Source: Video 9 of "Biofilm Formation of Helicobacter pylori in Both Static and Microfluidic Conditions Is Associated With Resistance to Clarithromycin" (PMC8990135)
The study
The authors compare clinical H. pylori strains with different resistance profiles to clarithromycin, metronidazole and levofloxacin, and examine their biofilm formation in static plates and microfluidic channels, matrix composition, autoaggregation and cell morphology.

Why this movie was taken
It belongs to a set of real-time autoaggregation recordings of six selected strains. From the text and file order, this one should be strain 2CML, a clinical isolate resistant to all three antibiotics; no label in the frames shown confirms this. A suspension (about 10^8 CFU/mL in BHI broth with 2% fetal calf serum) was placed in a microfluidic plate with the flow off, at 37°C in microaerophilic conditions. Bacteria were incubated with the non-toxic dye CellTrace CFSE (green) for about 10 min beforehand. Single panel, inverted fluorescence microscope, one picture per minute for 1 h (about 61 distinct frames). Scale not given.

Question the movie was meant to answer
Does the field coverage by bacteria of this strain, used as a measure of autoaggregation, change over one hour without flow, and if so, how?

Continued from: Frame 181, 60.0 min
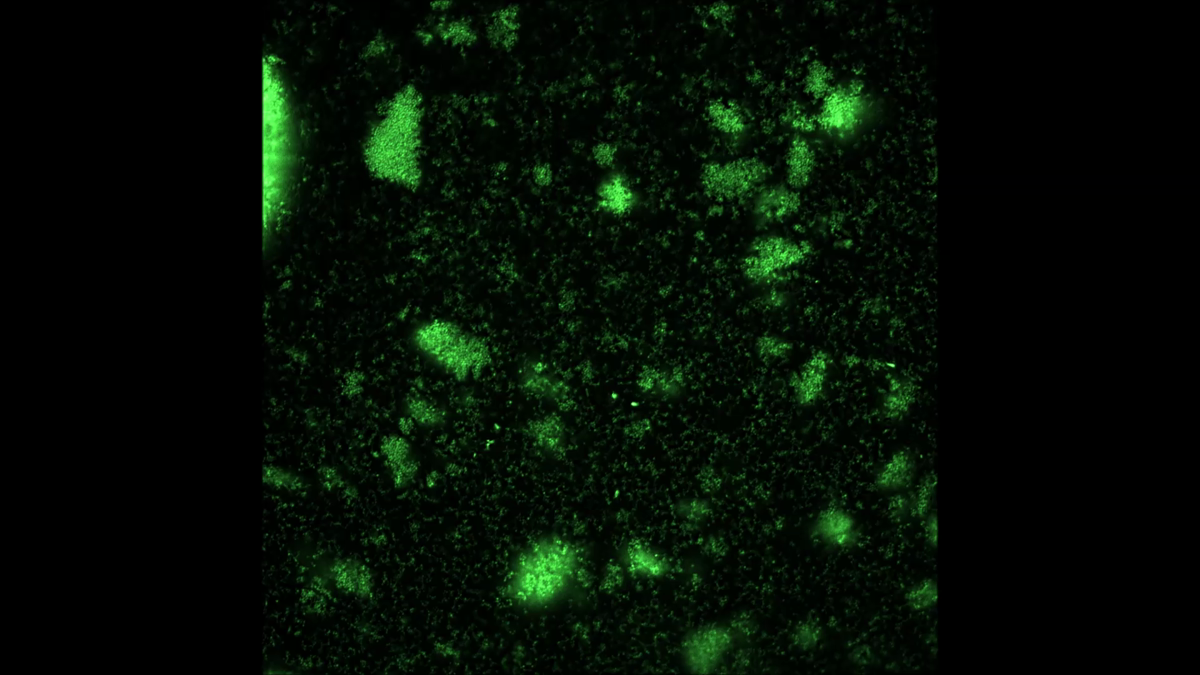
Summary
These H. pylori, probably strain 2CML, already formed dense, cohesive islands at 0 min, so much of their aggregation came before recording. With flow off, preformed clumps sank onto the surface. The heaviest delivery came in the first 6 min, but sizeable clumps still landed at about 15, 25, 33 and 40 min, and others until 59 min. One could be followed from haze to compact body to flat granular patch between 7 and 10 min; its footprint grew by about a sixth and its peak dimmed while its total signal held steady, so it slumped without gaining cells. Not every clump flattened: part of the mid-field one was still hazy 26 min after landing. Single cells and tiny clusters also accumulated throughout, roughly doubling in number. The large islands kept their outlines, and neighbouring groups neither drew together nor clearly fused. New small particles came to rest no closer to earlier ones, or to the islands, than chance placement would give, which argues against local recruitment. The probable system is therefore bacteria that cohere within aggregates formed earlier and settle beside others. Division is too slow to explain single-step arrivals, though bonding within the smallest clusters cannot be excluded.

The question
Coverage increases over the hour, from about 12% to 22% of the field at one fixed brightness threshold, and from about 16% to 34% at a lower one. It therefore roughly doubles. About half to two-thirds of the gain lies where new clumps landed, a quarter to two-fifths in the fine layer between islands, and less than a tenth in the islands present at the start. The islands dim by roughly 15-20%, with small brightness swings, so a fixed threshold probably understates the rise, and the exact figure depends on the threshold. As a test of autoaggregation the movie answers only partly: settling and flattening raise coverage without new bonds, while stacked cells go uncounted. Three other recordings of the set that I compared also rise two- to threefold, so the rise alone is not special to this strain. This one field cannot link the behaviour to resistance. In a later study the same group defines speed of autoaggregation as the rate of field coverage relative to 0 min [PMC11513322], a measure that would include settling.

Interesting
1. Clumps hold together internally yet persist as close neighbours, as in the gap between three upper-right islands from 6 to 60 min. Surface attachment may arrest them before they can bond. The lack of visible merging is fairly certain; the cause is not. In other work with strain G27, proteinase K abolished aggregate formation whereas DNase I had no significant effect, and neither fully dispersed aggregates already formed [PMC13393416]. Passivated surfaces or gentle mixing, with and without protease added before clumps form, could separate surface attachment from cell-to-cell bonding.

2. The brightest, deepest-looking island, low in the field, dims by about a quarter and becomes more granular from 0 to 60 min while keeping its outline; two other large islands dim by roughly 15-20%. CFSE bleaching probably explains most of this, and its cells settling into a flatter layer could add the rest. Confocal stacks with bleaching controls would decide; confidence is low.

3. One very bright mid-field body wanders about 7% of the field width in the first 22 min, drifts back toward a stationary neighbour until 34 min, then turns near one place. Its early path is irregular, as expected for a loose particle jostled by diffusion, and the later confinement suggests it became tethered. It could be a heavily stained cell, a small cluster or a dye particle. The movement is certain, its identity is not. Faster high-magnification imaging with membrane and DNA stains, comparing live, killed and non-motile bacteria, would test this.

